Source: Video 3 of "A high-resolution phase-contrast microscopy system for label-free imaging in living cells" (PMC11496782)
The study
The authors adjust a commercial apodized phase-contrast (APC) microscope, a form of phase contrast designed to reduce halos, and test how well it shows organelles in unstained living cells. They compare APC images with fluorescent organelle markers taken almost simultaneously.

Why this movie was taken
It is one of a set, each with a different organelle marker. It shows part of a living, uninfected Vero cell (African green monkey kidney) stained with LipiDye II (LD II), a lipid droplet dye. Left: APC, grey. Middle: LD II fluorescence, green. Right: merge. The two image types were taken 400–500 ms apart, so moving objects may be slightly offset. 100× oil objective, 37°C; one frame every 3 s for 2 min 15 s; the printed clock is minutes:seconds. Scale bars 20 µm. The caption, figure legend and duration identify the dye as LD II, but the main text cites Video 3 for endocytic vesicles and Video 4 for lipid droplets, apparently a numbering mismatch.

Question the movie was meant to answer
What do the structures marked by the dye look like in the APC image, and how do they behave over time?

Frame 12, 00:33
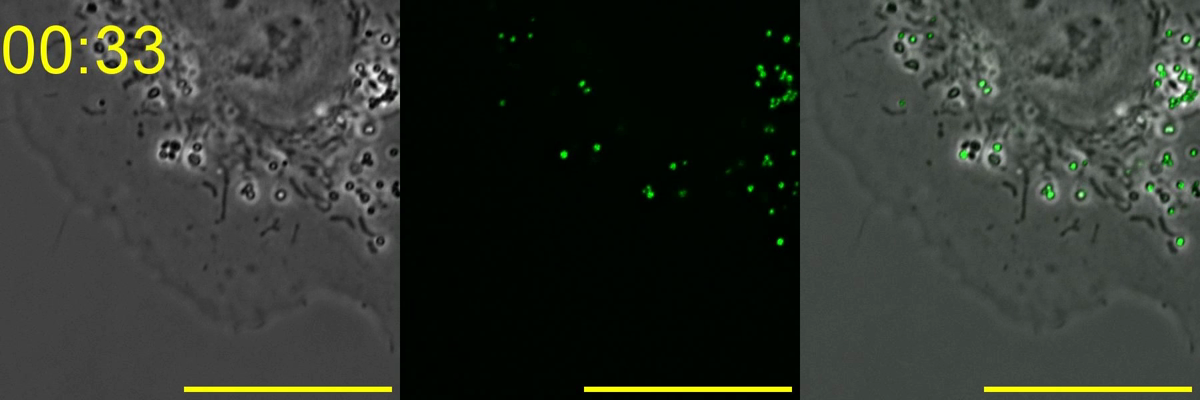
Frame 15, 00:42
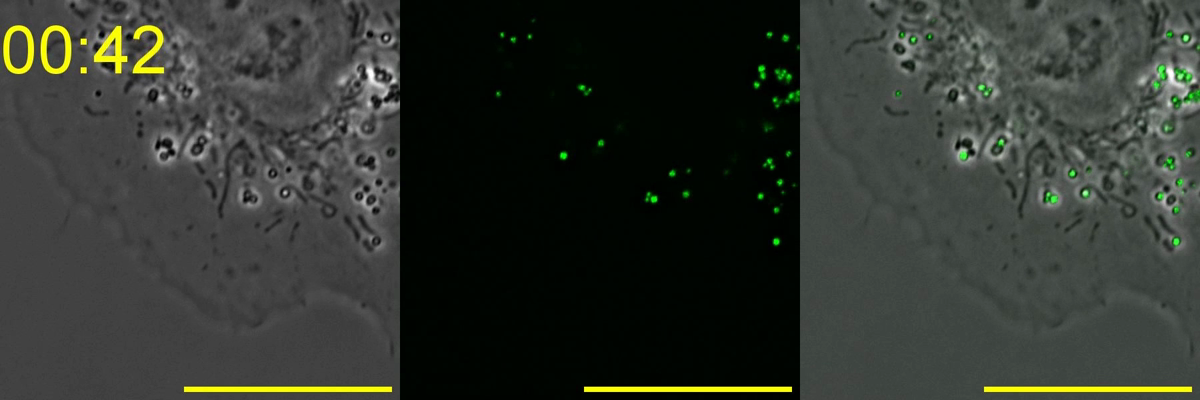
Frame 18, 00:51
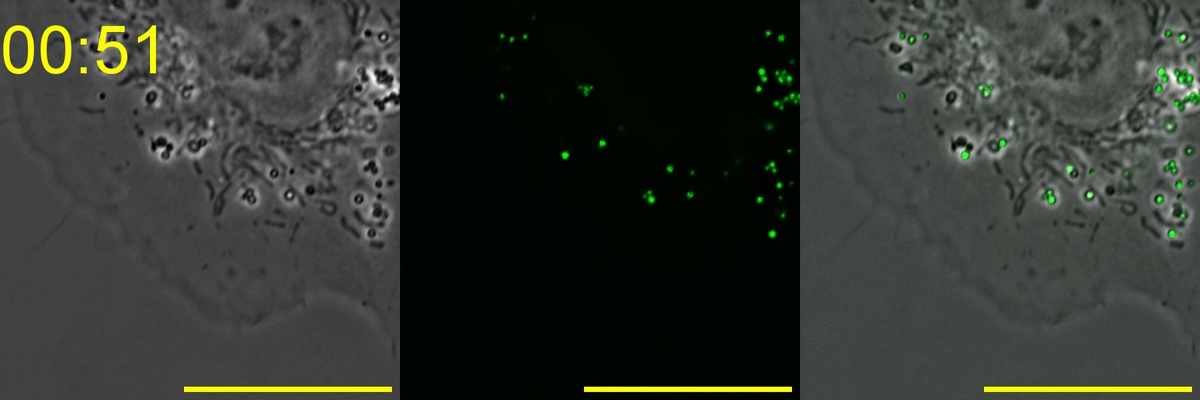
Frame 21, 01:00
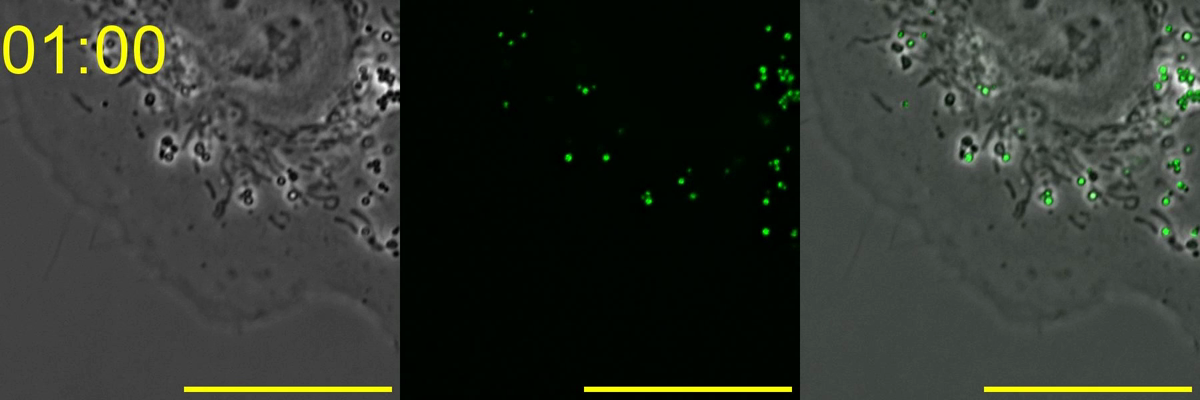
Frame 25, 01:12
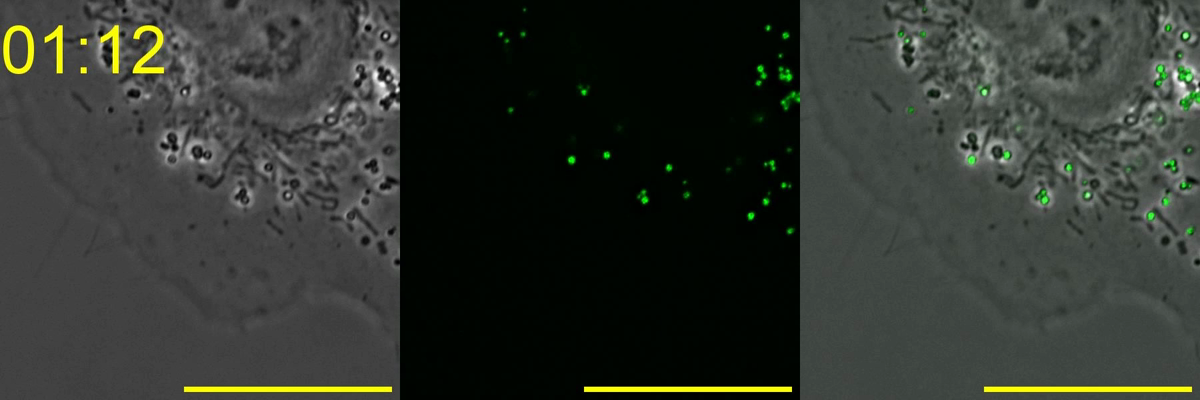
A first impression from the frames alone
Two different cargoes appear to share stopping places as well as a path. Seen: the dark granule slows beside the looped thread in frames 10-12, then jumps about 2 µm nucleus-ward and slows again. About a minute later the travelling LD II droplet stops at nearly the same loop in frames 30-33, then jumps a similar distance to a second stop close to the granule's (frames 34-35). The notes report the shared line, but not the shared pauses or the loop at the first one. Inference: stops may be set by a local obstacle, a microtubule crossing, or contact with the looped organelle rather than by random motor detachment. Only two cargoes were seen, and a gap between organelles could channel both.

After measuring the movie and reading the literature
Two cargoes slow at one spot, not two
In one cell, a dark granule and, about a minute later, a lipid droplet travel the same line, and both slow and go out of focus at one spot beside a looped mitochondrion-like thread, but their next stops differ and the cause was not tested.

The first reader proposed that a dark granule and a lipid droplet, moving inward about a minute apart, share a path and two stopping places. One of the two stops holds, in two cargoes of one cell; the tests of cause cannot be run, because nothing else is labelled.

The evidence against comes first. After the common spot the cargoes rest 1.1-2.1 µm apart, beyond the reader's own limit. The droplet's longest mid-path stop, about 18 s, is not shared: the granule crossed that point in its fastest step. Over all stops the match is no better than random placement, although the same test detects copied stops. Video 2 gave no repeat.

What remains is the first spot. The granule slows there in frames 9-12 and the droplet in frames 30-33, both creeping at 0.1-0.2 µm/s and not halting. Their mean positions lie 0.03-0.77 µm apart depending on the frames chosen, median 0.29 µm. Both overlap or touch the loop.

A feature the reader did not mention is that both change focus there. The granule turns from a black disc into a ring within two frames. The droplet gains a bright centre and its fluorescence falls from 217 to 145 and then 64, while five other droplets do not fall together. The authors' z-stack of a droplet looks the same when focus is moved. Fast motion alone is not enough, since the same droplet's earlier jump kept 94% of its brightness. I infer a height change; its size and direction are unmeasured. It is not a simple slope, because the granule is black again at frame 18 and a nearby droplet stays bright.

The most ordinary reading is stop-and-go transport along a common line, with slowing and a height change at the edge of the crowded zone around the nucleus. A microtubule crossing remains possible: endolysosomes pause about 6 s at tight crossings and change height there (the nearest paper opened). Contact with the loop is less favoured, since the loop moved about 0.8 µm by eye between the visits while the slow spot did not, but its position is noisy.

The source paper shows the appearance of these organelles and does not follow them. What is left as new is one site and two unlike cargoes, a single case.

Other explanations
1) Coincidence: pauses placed independently on a shared track. For: stop positions do not beat chance. Against: both cargoes also change focus at the spot, though that is n = 2. About 20%.
2) Fixed local roadblock such as a microtubule crossing. For: close stop-1 positions in cell coordinates with a focus change, as published for endolysosomes at crossings. Against: one site, two cargoes, no microtubule label, no repeat in Video 2. About 15%.
3) Contact with the looped organelle. For: both cargoes touch it. Against: the loop centre moved about 8 px (0.8 µm) between frames 12 and 28 by eye (hole positions about 325 to 333 px but noisy) while the stop did not; neither cargo stays attached. About 5%.
4) Tracking, bleaching or stage-focus artefact. For: 3 s sampling; granule link across frames 12-13 judged by eye; some droplets fluctuate. Against: both channels place the droplet at the loop; followed neighbours do not dim together and the droplet partly recovers. About 5%.

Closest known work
Nearest: PMC5482975 (passages opened; J Cell Sci 2017). Same: cargo pauses for seconds (mean about 6 s) at a local site and changes height while getting past. Differs: labelled microtubules and many endolysosomes there; here 2 cargoes, one of them a lipid droplet, no microtubule label. Left as new: only that a dark granule and a lipid droplet did this at one site in one cell. It cites Bálint et al. 2013 on pausing at intersections, which was not found or opened here.
PMC12937800 (passages opened; 2026): pause-and-run transport, active motors during pauses; no shared site for two cargo types in the passages read.
PMC12914761 (passages opened): a related phase method; the ring-like look of droplets depends on focus; no shared pause site seen.
PMC8067576, PMC9527339 (abstracts only): droplet motility reviews.

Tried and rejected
Shared second stop: rejected, 1.12-2.09 µm. More agreement than chance: not supported. Sub-0.2 µm agreement at stop 1: withdrawn as precision, range 0.03-0.77 µm. Bleaching or whole-field defocus as cause of dimming: unlikely, five followed droplets do not fall together. Loop-fixed stop: disfavoured but loop tracking is noisy. LD II in the granule: near background. Repeat in Video 2: not found. A fuller survey of fast droplet steps gave only nine candidates, several of them linking errors, so no specificity test across cargoes. Tests that cannot be run here: microtubule or mitochondrial label, z-stack over time, many cargoes on this path.

